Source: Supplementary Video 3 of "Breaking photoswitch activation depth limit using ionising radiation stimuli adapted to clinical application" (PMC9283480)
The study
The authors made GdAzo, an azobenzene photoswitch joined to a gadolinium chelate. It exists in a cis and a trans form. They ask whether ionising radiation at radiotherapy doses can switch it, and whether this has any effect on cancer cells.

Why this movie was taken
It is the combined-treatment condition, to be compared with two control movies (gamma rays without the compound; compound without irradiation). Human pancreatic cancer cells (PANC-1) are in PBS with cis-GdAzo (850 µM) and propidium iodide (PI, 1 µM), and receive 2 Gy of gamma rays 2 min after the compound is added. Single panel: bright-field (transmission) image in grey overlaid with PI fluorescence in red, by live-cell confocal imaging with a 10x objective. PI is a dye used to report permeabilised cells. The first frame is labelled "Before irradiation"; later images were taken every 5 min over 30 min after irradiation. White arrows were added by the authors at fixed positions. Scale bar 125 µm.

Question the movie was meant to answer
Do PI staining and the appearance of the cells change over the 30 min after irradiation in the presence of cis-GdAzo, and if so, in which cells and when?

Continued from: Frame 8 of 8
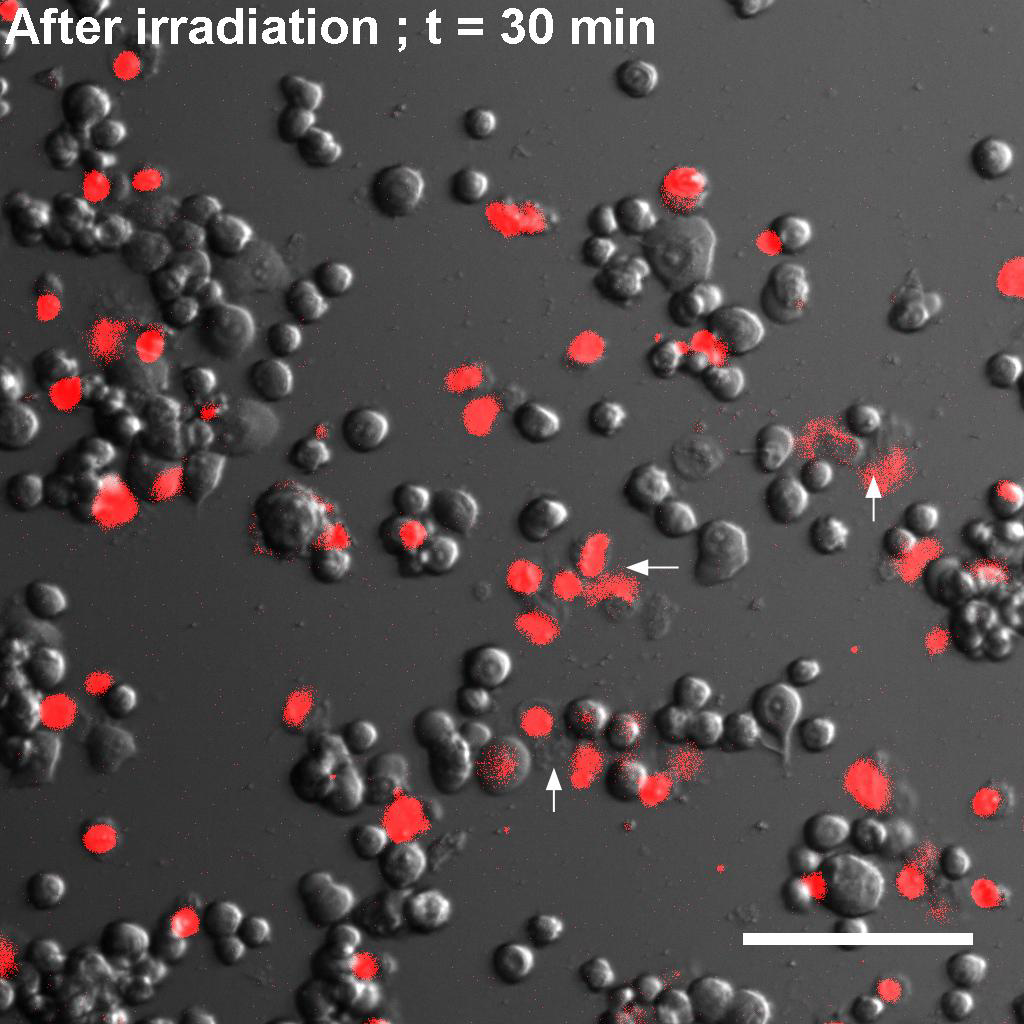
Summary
PANC-1 cells exclude PI while the plasma membrane holds; once it fails, PI enters and binds nucleic acids. Before irradiation, about a dozen PI-positive bodies marked cells or remnants already permeable. At 1 min, PI-positive bodies had roughly tripled, including both cells at the upper-right arrow, although drifting bodies inflated the count. From 1 to 10 min, the main change was mechanical: spread cells retracted, rounded and often blebbed while still excluding PI, probably through cortical contraction and weakened adhesion. From 15 min, some rounded cells became permeable. The left-arrow cell turned pale with a small PI patch at 15 min and a nucleus-sized one at 20 min. The lower-arrow cell was sealed at 15 min and a ghost with a PI-filled nucleus at 20 min. More cells failed by 25 and 30 min. Losses remained patchy, and most cells still excluded PI. Shape change and permeabilisation were therefore linked in some cells, but separable.

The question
Yes: both PI staining and appearance change, PI in a minority of cells. The upper-right-arrow pair is PI-positive by 1 min (frame 2), the left-arrow cell from 15 min (frame 5) and the lower-arrow cell by 20 min (frame 6), with further cells at 25–30 min (frames 7–8). Rounding and blebbing are more widespread and begin earlier (frames 2–4).

The control movies put this in proportion. Counting nucleus-sized PI bodies from the first to the last frame, the combined treatment goes from 9 to 48, gamma rays alone from 13 to 25, and compound alone from 20 to 29. Spread cells also stay flat more often in both controls. The combined rise is thus the largest, but much of the excess comes by 5 min, when drift is worst. From 5 to 30 min the stained area grows almost as much with compound alone as with both, and little with gamma rays alone, so compound toxicity probably contributes to the late losses. With one field per condition, differing baselines and moving cells, this supports a combined effect without proving it, and no movie shows photoswitching.

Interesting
Some cells turn pale before PI fills the nucleus (the upper-left-cluster cell at 20–25 min), whereas the large cell left of the lower arrow gains nuclear PI while keeping its outline. Leak size or rate may differ. I am fairly confident of the two patterns, less of the explanation. Imaging every few seconds with cytosolic calcein and PI, plus dextrans of graded size, would test it.

The large ball blebs at 5–10 min, is smooth at 15 min and lobed at 20 min, then stays rough, which suggests a cortex that could still retract blebs; in other cells, blebs are thought to retract as a cortex reforms inside them (PMC4632591). Yet PI gathers along its margin from 15 min while its centre stays unstained, so leaky edge fragments or adhering debris are possible. The shape changes are clear; the mechanism is a guess. Myosin or ROCK inhibition, with a membrane dye and calcium-containing medium, would test it.

PI-stained nuclei at the upper-right arrow become dim and irregular, so endpoint intensity could underestimate death. The left one loses about 40% of its displayed PI from 5 to 30 min, against about 10% in a stable stained body elsewhere, so bleaching alone is unlikely; chromatin swelling or loss is my best guess. Histone-GFP, z-stacks and reduced illumination would test it.

